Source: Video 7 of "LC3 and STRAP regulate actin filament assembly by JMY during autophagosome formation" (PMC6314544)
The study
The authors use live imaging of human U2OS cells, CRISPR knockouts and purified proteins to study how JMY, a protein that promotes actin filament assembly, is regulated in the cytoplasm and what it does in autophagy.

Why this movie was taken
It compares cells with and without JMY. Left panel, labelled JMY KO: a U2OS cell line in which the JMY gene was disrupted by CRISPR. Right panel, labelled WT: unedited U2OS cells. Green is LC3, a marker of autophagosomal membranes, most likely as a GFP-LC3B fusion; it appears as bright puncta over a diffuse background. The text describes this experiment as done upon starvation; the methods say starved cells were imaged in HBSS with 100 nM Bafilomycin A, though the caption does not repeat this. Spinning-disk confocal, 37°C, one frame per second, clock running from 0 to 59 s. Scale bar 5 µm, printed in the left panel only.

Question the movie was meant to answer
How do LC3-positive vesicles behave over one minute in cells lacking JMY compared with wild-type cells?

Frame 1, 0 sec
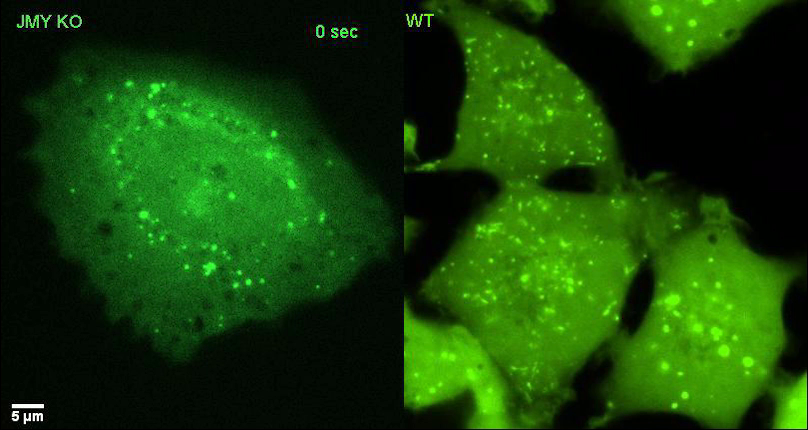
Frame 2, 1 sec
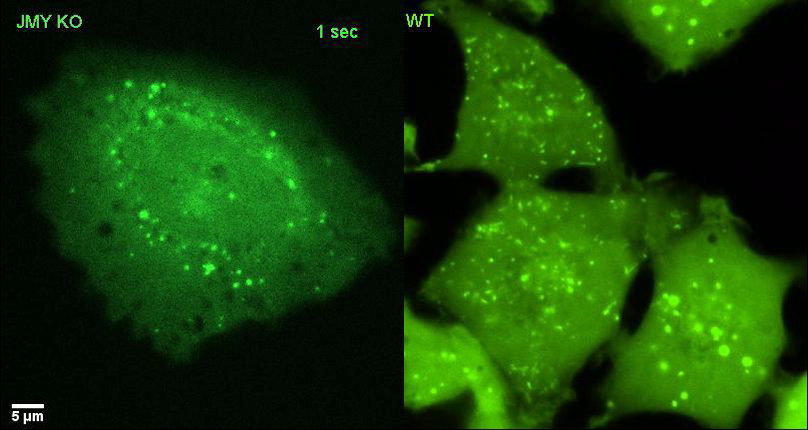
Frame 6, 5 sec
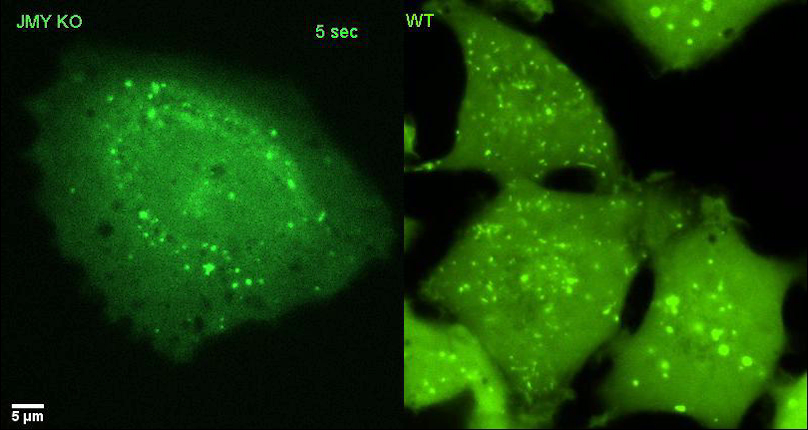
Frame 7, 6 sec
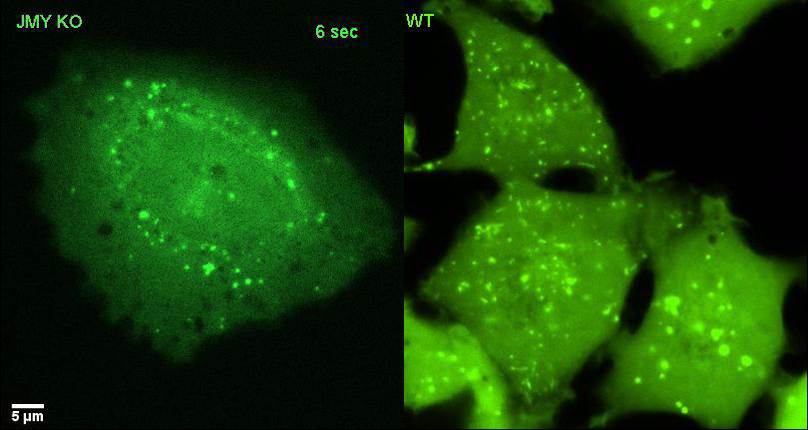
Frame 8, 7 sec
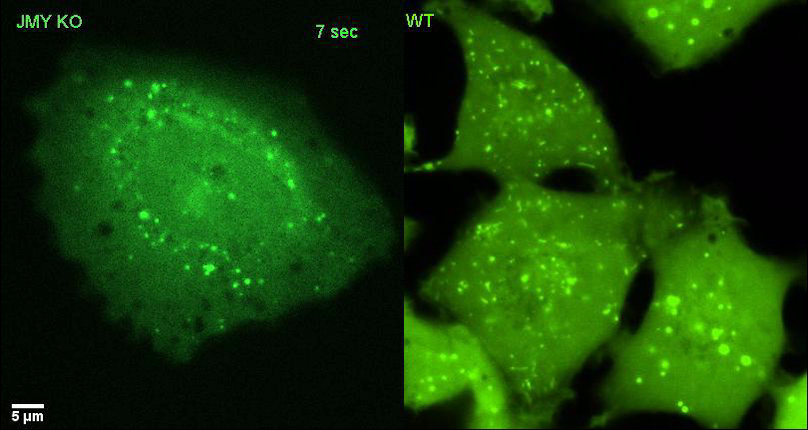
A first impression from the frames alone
The typical knockout vesicle is quieter, not just the rare long runner. Seen and measured in the notes: the median shift over 10 s is about 0.14 µm in the knockout against 0.4-0.5 µm in three wild-type cells. Because the median differs, the contrast is not only a loss of the few motor runs; background jostling also looks smaller. Inference: JMY-driven actin may agitate or untether vesicles generally, or the knockout cytoplasm may be stiffer or more crowded for everything in it. These make opposite predictions for an inert particle. Only one knockout cell is shown, so cell-to-cell variation or flatness remains possible.

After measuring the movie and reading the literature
Nearly all autophagosomes slow without JMY
In the one knockout cell shown, the typical autophagosome shifts about a third as far in ten seconds as in the four normal cells measured; the paper already plots this population-wide slowing, and the movie cannot show that passive jostling also changed.

The test this finding needs cannot be run: there is one knockout cell, no inert tracer, no actin channel and no rescue. What follows is therefore a confirmed difference with an open cause.

LC3 marks autophagosomal membranes, and JMY builds actin that can push them. In the knockout cell the median 10-s shift is 0.134 µm; in 4 of 4 measured wild-type cells it is 0.37-0.55 µm. It is not only the long runners: 54% of knockout tracks stay below 0.15 µm, against 0-3% in each wild-type cell. Measures without linking agree, and noise, drift, threshold and puncta size do not explain it. Equal panel scale is supported, not proven.

The paper already shows this. Fig. 2F prints medians of 0.176 and 0.029 µm/s, with most knockout vesicles in the lowest bin, and the legend says 'almost nonmotile'.

The added claim, lower background jostling, stays undecided. After removing obvious runs, wild-type vesicles move 1.7-2.3 times farther. Yet real knockout tracks with simulated active movement added, and nothing else changed, come close to 3 of 3 wild-type cells through the same filter. The solutions are not unique: some are short bursts, others slow movement most of the time, and a small extra diffusion slightly improves two of the three fits. In Video 6 the gap nearly closes: strict run removal leaves 0.132 and 0.117 µm in two untreated cells, against 0.096 with CK666. At one frame per second, jostling and brief propulsion cannot be separated.

I favour intermittent JMY-Arp2/3 propulsion. One CK666-treated cell shows the same quiet state (0.102 against 0.310 and 0.314 µm), and wild-type steps keep direction for seconds in two cells. Fig. 1F reports still and fast puncta, sorted by STRAP and LC3, in the same experiment, which argues against a cytoplasm stiff for everything.

Some results go against me. Wild-type cell E shows no lasting direction, and cell C loses it after 4 s. In JMY-overexpressing starved cells about a third of LC3 puncta lack detectable JMY (Fig. S1B), so direct propulsion should leave more still vesicles than the 0-3% seen. Two wild-type dark vacuoles also moved more than the seven in the knockout, though too few and noisy to count.

Tracking inert particles faster, in knockout, wild-type and rescued cells, would decide. I rate the finding real, ordinary and already plotted.

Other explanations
1. Non-run jostling or tethering truly differs: about 20%. For: run-free WT tracks spread faster (0.0016-0.0019 against 0.0003 µm²/s), but only 9, 11 and 2 tracks; extra diffusion of about 0.0005 µm²/s slightly improves 2 of 3 fits; few still WT vesicles. Against: active movement alone nearly fits; strict residue in Video 6 is near the quiet level in 2 of 2 untreated cells.
2. Stiffer or more crowded KO cytoplasm for everything: about 5%. For: 7 dark vacuoles in KO moved 0.09-0.16 µm per 10 s, 2 in WT 0.17 and 0.25. Against: KO values are near their own 1-s noise, the WT ones may drift with the cell, n=2; still and moving puncta are reported in the same experiment.
3. Cell shape, flatness, health or session: about 12%. 1 flat KO cell, separately imaged compact WT cells. Against: Fig. 2F pools 293 and 226 vesicles, double-blind. The movie cannot exclude it.
4. Tracking, noise, drift, scale: about 3%. Larger puncta in C and E move more, so size is not the cause.

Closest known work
Nearest, opened: PMC6314544, the source (passages, Fig. 1, 2, S1, S2, S4). Same cells and contrast, median and full histogram printed. Left over: that non-run motion might also differ, which is unproven.
PMC4532831 (opened, passages): LC3 recruits JMY to autophagosomes and its actin nucleation aids their formation; the passages found gave no vesicle speeds.
Not opened, abstract or opening only: PMC8084344, PMC6697732, PMC4967107 (JMY/WHAMM and autophagy or apoptosis), PMC11245105 (GEM tracers). None describes non-run LC3 motion in what I saw.

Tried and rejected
- Drift, common motion, threshold, noise, flashes, amplitude as causes: rejected.
- Run removal as proof of reduced jostling: rejected; simulated active movement on KO tracks leaves a similar residue.
- My own first claim of 2-s bursts at 0.2 µm/s: withdrawn; wider fitting shows the parameters are not determined.
- Some simpler burst settings failed: long fast runs left too small a residue (0.12 after strict filter against 0.18).
- Dark vacuoles as tracers: too few and noisy.
- Hidden JMY-mCherry in the WT red channel: red/green equal at puncta and background (0.42, 0.40), so a display colour.
- Video 1 colour classes: few (6 STRAP-only, 13 green-only). Fed cells in Videos 1 and 3 had medians of 0.21-0.25 in red or green, not clearly still by my tracker, which does not support 'nonmotile' for all fed puncta.
- Two runs of my scripts stopped or were superseded (a check stopped at WT E).

